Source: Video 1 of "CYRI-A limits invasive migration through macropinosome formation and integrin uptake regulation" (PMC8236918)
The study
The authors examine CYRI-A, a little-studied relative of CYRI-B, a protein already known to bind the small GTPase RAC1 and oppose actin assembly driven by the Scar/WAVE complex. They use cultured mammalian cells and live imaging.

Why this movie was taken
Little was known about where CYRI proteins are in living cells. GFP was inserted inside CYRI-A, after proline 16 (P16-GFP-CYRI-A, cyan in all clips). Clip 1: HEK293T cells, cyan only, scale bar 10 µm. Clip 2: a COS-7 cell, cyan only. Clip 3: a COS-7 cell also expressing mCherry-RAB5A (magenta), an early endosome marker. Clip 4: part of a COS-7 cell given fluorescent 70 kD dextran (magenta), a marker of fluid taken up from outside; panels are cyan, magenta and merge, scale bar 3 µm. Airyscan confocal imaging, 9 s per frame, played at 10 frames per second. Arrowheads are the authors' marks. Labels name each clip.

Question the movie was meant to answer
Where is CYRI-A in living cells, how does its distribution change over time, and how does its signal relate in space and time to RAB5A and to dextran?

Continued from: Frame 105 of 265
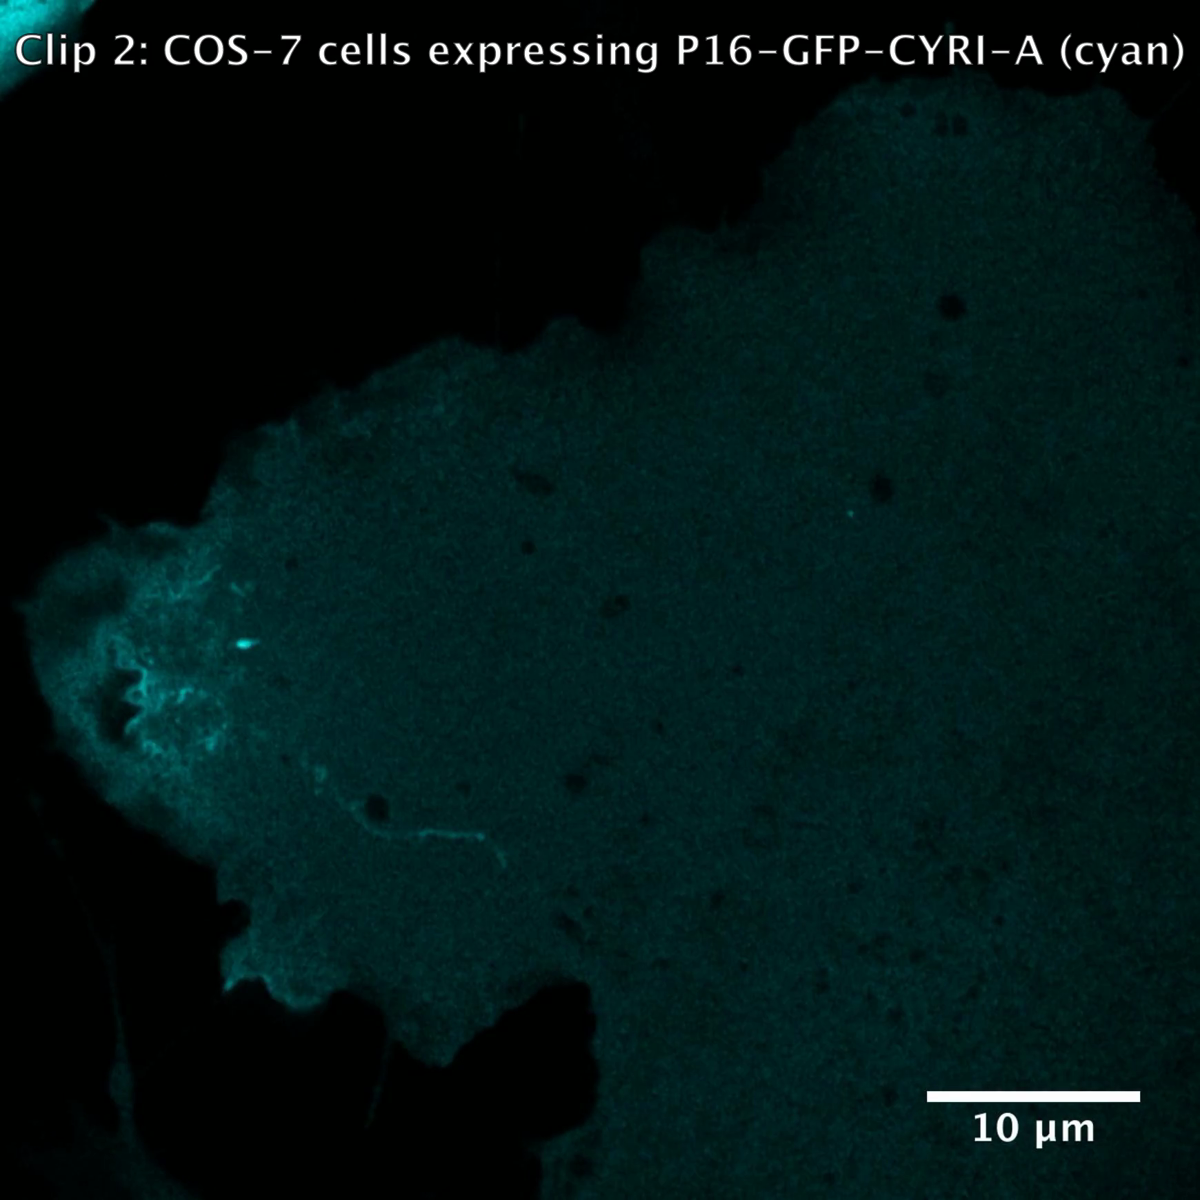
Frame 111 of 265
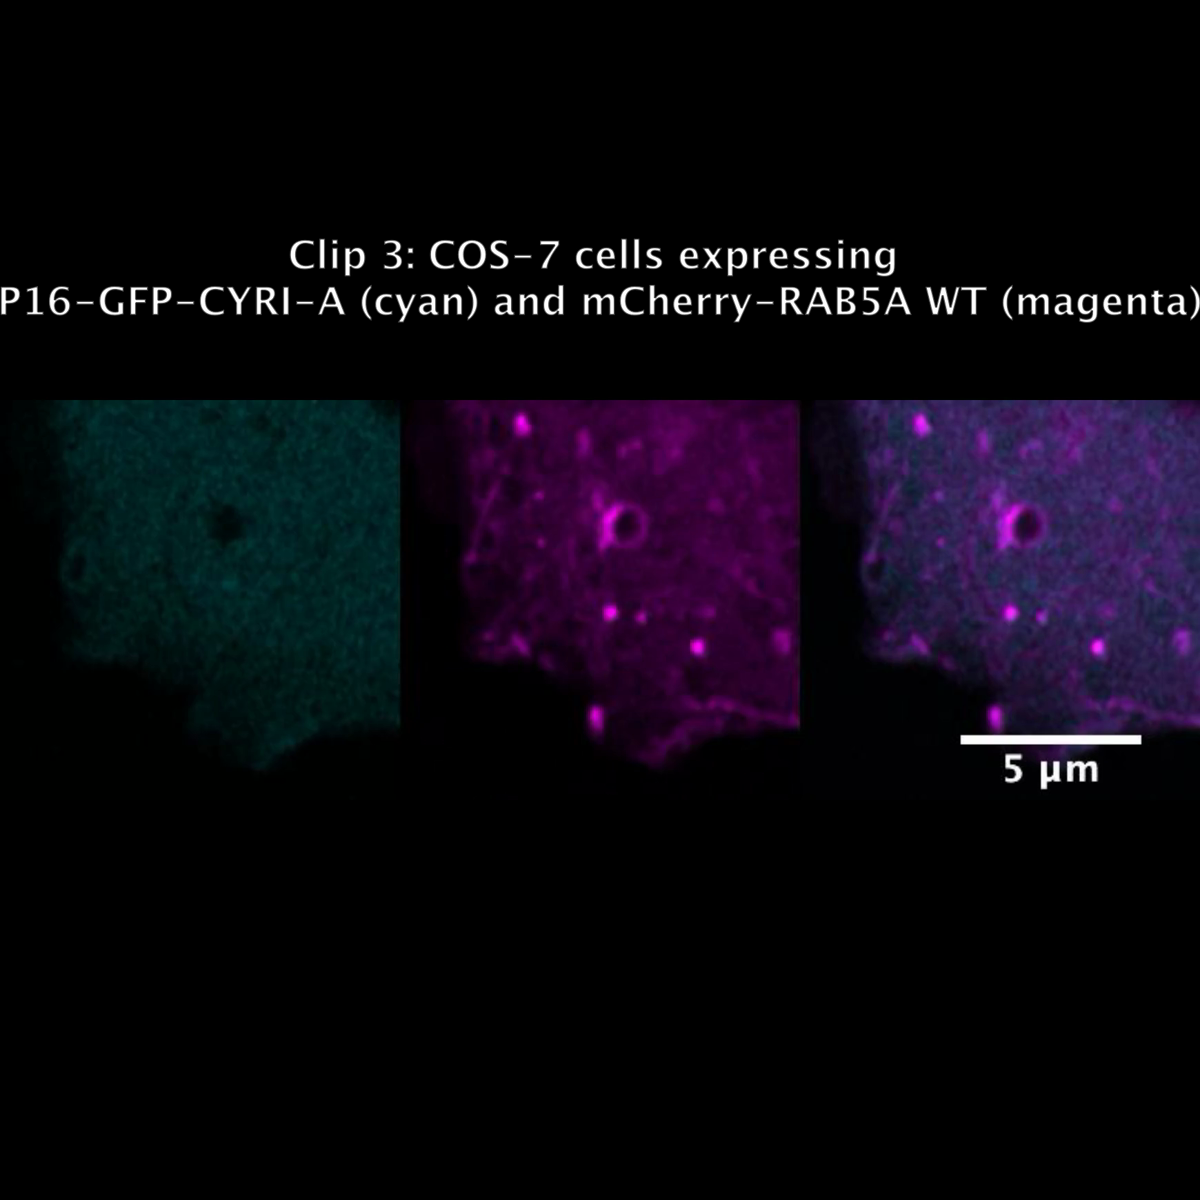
CYRI-A and RAB5A occupy largely separate membranes in this new COS-7 cell. RAB5A, which in other work arrives on macropinosomes soon after closure and promotes endosome fusion, coats a vacuole about 1.3 µm across. CYRI-A is merely excluded from its lumen, with no bright rim. This offers an identity for the rimless dark vacuoles of the earlier clips: some may be early endosomes that have already lost CYRI-A, although this one might never have carried it. RAB5A is densest on one side of the vacuole, where irregular patches abut it, perhaps smaller endosomes docking or fusing.

The compact RAB5A puncta also lack visible CYRI-A, so CYRI-A is not a general early endosome component. At the cell's left margin, a small hollow under 1 µm wide has a faint CYRI-A outline and only weak RAB5A; it could be a forming cup or a fold. A single frame cannot show a handover between the two proteins; that requires following one compartment through time.

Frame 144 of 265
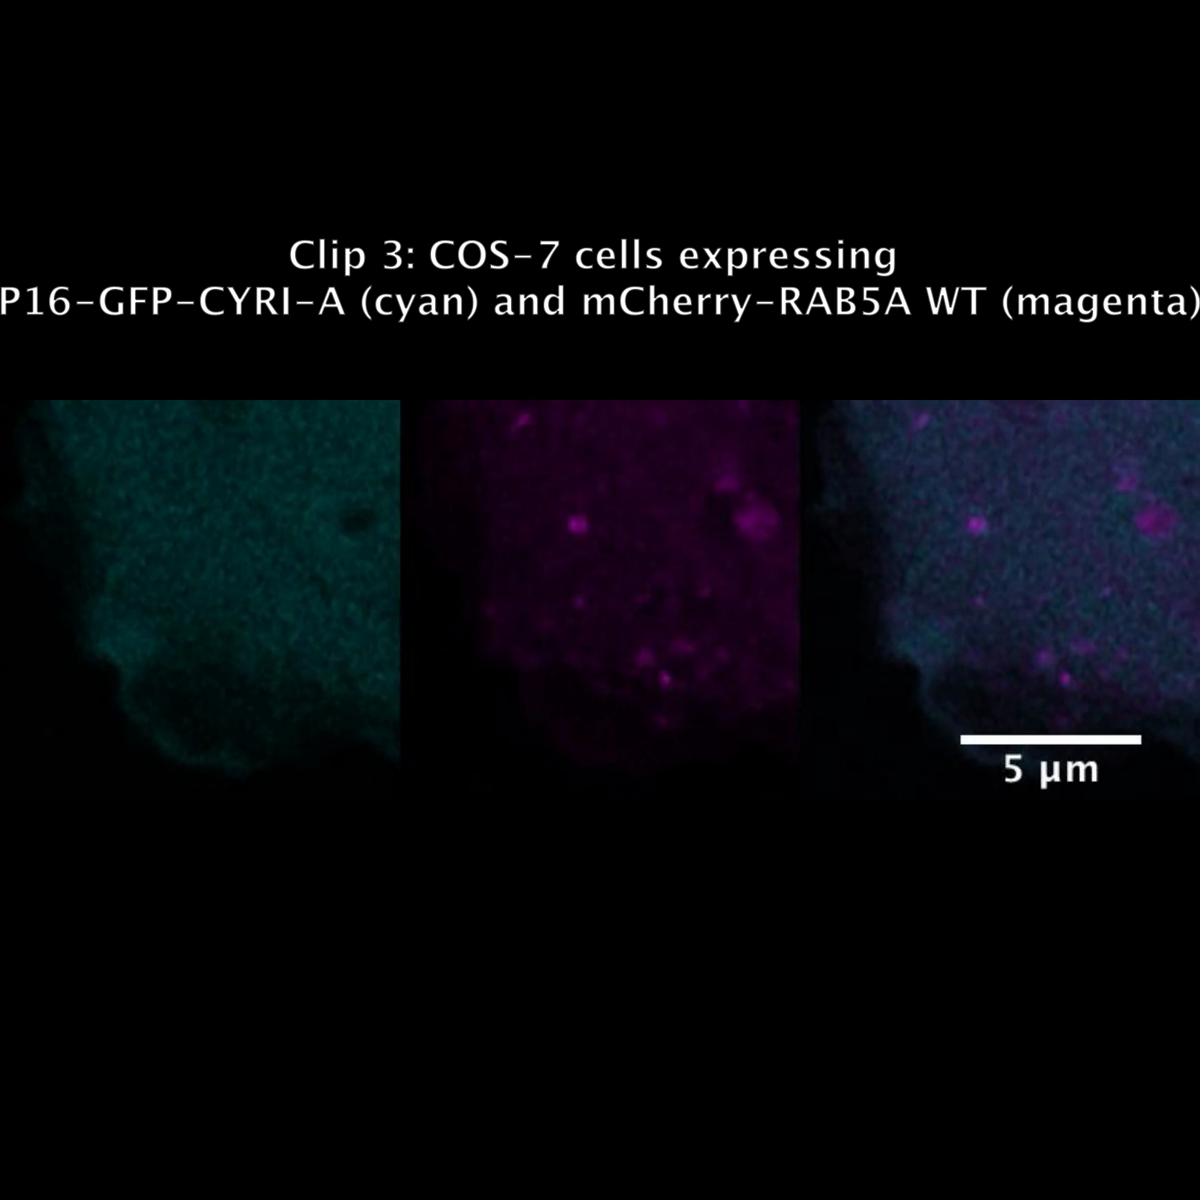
CYRI-A and RAB5A stay on separate membranes through these roughly five minutes. RAB5A still ringed a vacuole of similar size at frames 117, 122 and 127, probably the same one moving through the cytoplasm, and CYRI-A never gave it a bright rim. That fits a RAB5A stage lasting minutes without CYRI-A, but not a handover, because no compartment has yet been seen gaining one protein as it loses the other. The dark hole CYRI-A shows now lies under a filled RAB5A patch, perhaps the vacuole's coated cap. The overall RAB5A dimming is probably mostly bleaching.

The margin is the active site for CYRI-A. By frame 139 it traced a long, thin line along the lower left edge, and it now outlines a thin ruffle arching around a dim zone, with a hazy patch where the ruffle joins the cell body. RAB5A is weak along this arch. It is probably a lamella or forming cup, still without a closed compartment.

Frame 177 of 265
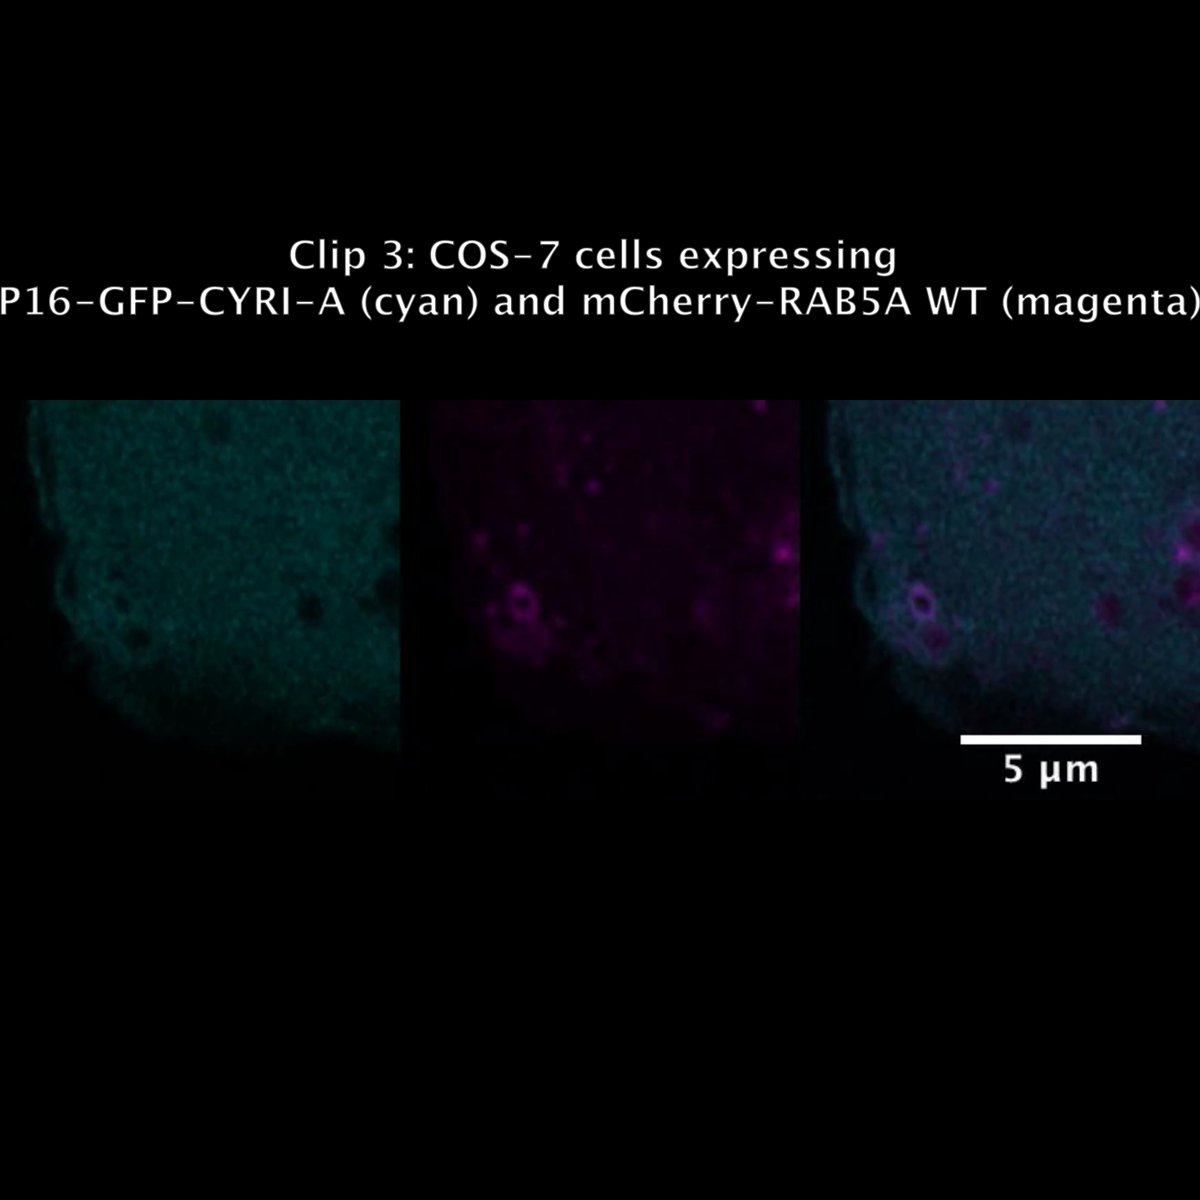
CYRI-A hands two compartments over to RAB5A, each within about a minute or so. Beside the earlier arch, a faint CYRI-A spot at frame 148 became a ring by 149, without RAB5A, and reached nearly six times the cytosolic level at 151. RAB5A first showed on it at 151 to 152, just as CYRI-A began to fall, and was at full strength by 154. Both lay on one ring, about 1 µm wide, until 156; from 157 RAB5A alone coated it while it moved inward. The overlap therefore lasted about 50 s, and CYRI-A's whole stay about 75 s. This adds a shared stage to the separate membranes seen before, and it supports the idea that some rimless vacuoles have passed their CYRI-A stage.

A second round ran the same way. A folded membrane at the margin carried weak CYRI-A at frames 167 to 168, became intense at 170 to 172 and resolved by 174 into a ring with smaller bodies beside it. RAB5A joined from about 172 and peaked at 176; now that ring carries RAB5A with almost no CYRI-A, while a fainter RAB5A-marked neighbour lies beside it.

The repeated order suits CYRI-A helping to end RAC1-driven actin assembly before RAB5A-dependent maturation. It does not show that one protein displaces the other, because RAB5A arrives while much CYRI-A is still present. A CYRI-A-lined hollow at the margin, lacking RAB5A, may be the next cup.

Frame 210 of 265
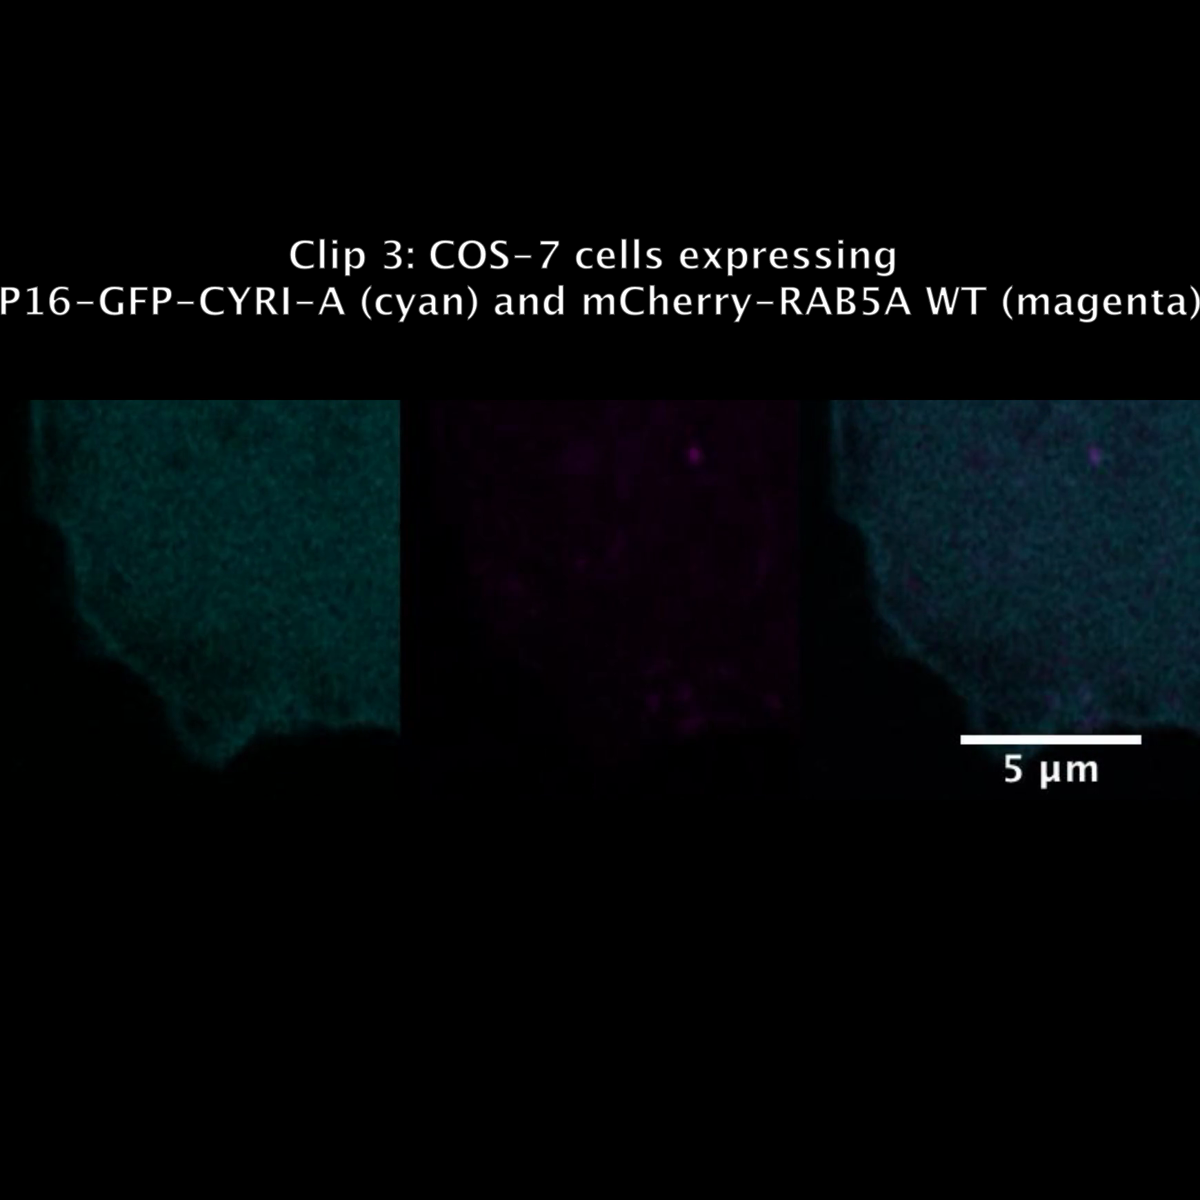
The compartment that took up RAB5A now shows how long this stage lasts: RAB5A stayed on what is probably the same ring from frame 177 to 205, about four minutes, while it drifted inward. CYRI-A did not return, so its release looks one-way. RAB5A puncta abutted the ring at frames 183 to 193 and one side was thickened at 199, consistent with docking and fusing endosomes, though fusion is not resolved. By 205 the ring was dim, and it is now absent. Dark vacuoles vanish too, so a focus shift is as likely as RAB5A loss.

A larger vacuole, about 1.4 µm wide at frame 199, lacked both proteins and may be past its RAB5A stage.

The hollow I proposed as the next cup was still partly CYRI-A-lined at 183, with RAB5A puncta beside it, but was gone by 188 with no CYRI-A ring following; it may have collapsed. The margin then protruded thinly and now carries a weak CYRI-A line, without a cup.

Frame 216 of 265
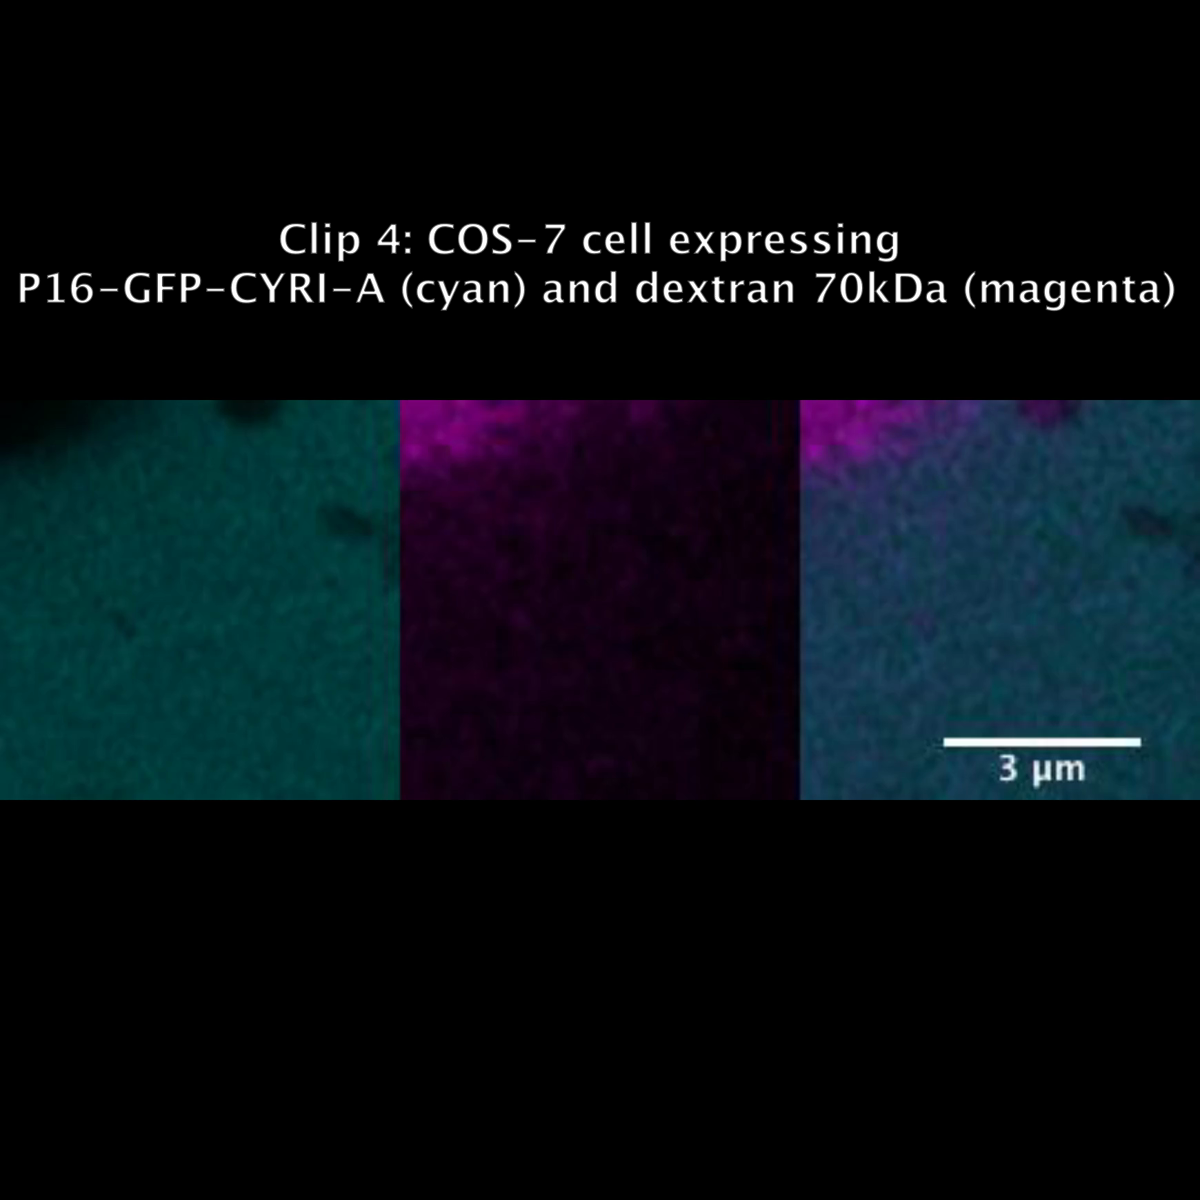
A new COS-7 cell now supplies the fluid marker missing so far. Dextran of 70 kD cannot cross membranes and in other work enters mainly by macropinocytosis, so a compartment holding it contains, or is still open to, outside fluid. Here dextran fills the medium beyond the cell margin, while CYRI-A is spread evenly through the cytosol with no bright ring or lined edge. This is probably a resting moment before a cup forms in this small region.

A hollow about 0.9 µm wide, close to the margin, excludes CYRI-A, has no bright rim and holds some dextran, dimmer than the medium. It may be a macropinosome that has already lost CYRI-A, but the image cuts it off, so it could still be open to the medium. A deeper, elongated hollow of similar length has no clear dextran. It may have formed before dextran was added or be another organelle, so not every CYRI-A-free hollow can be read as a macropinosome.

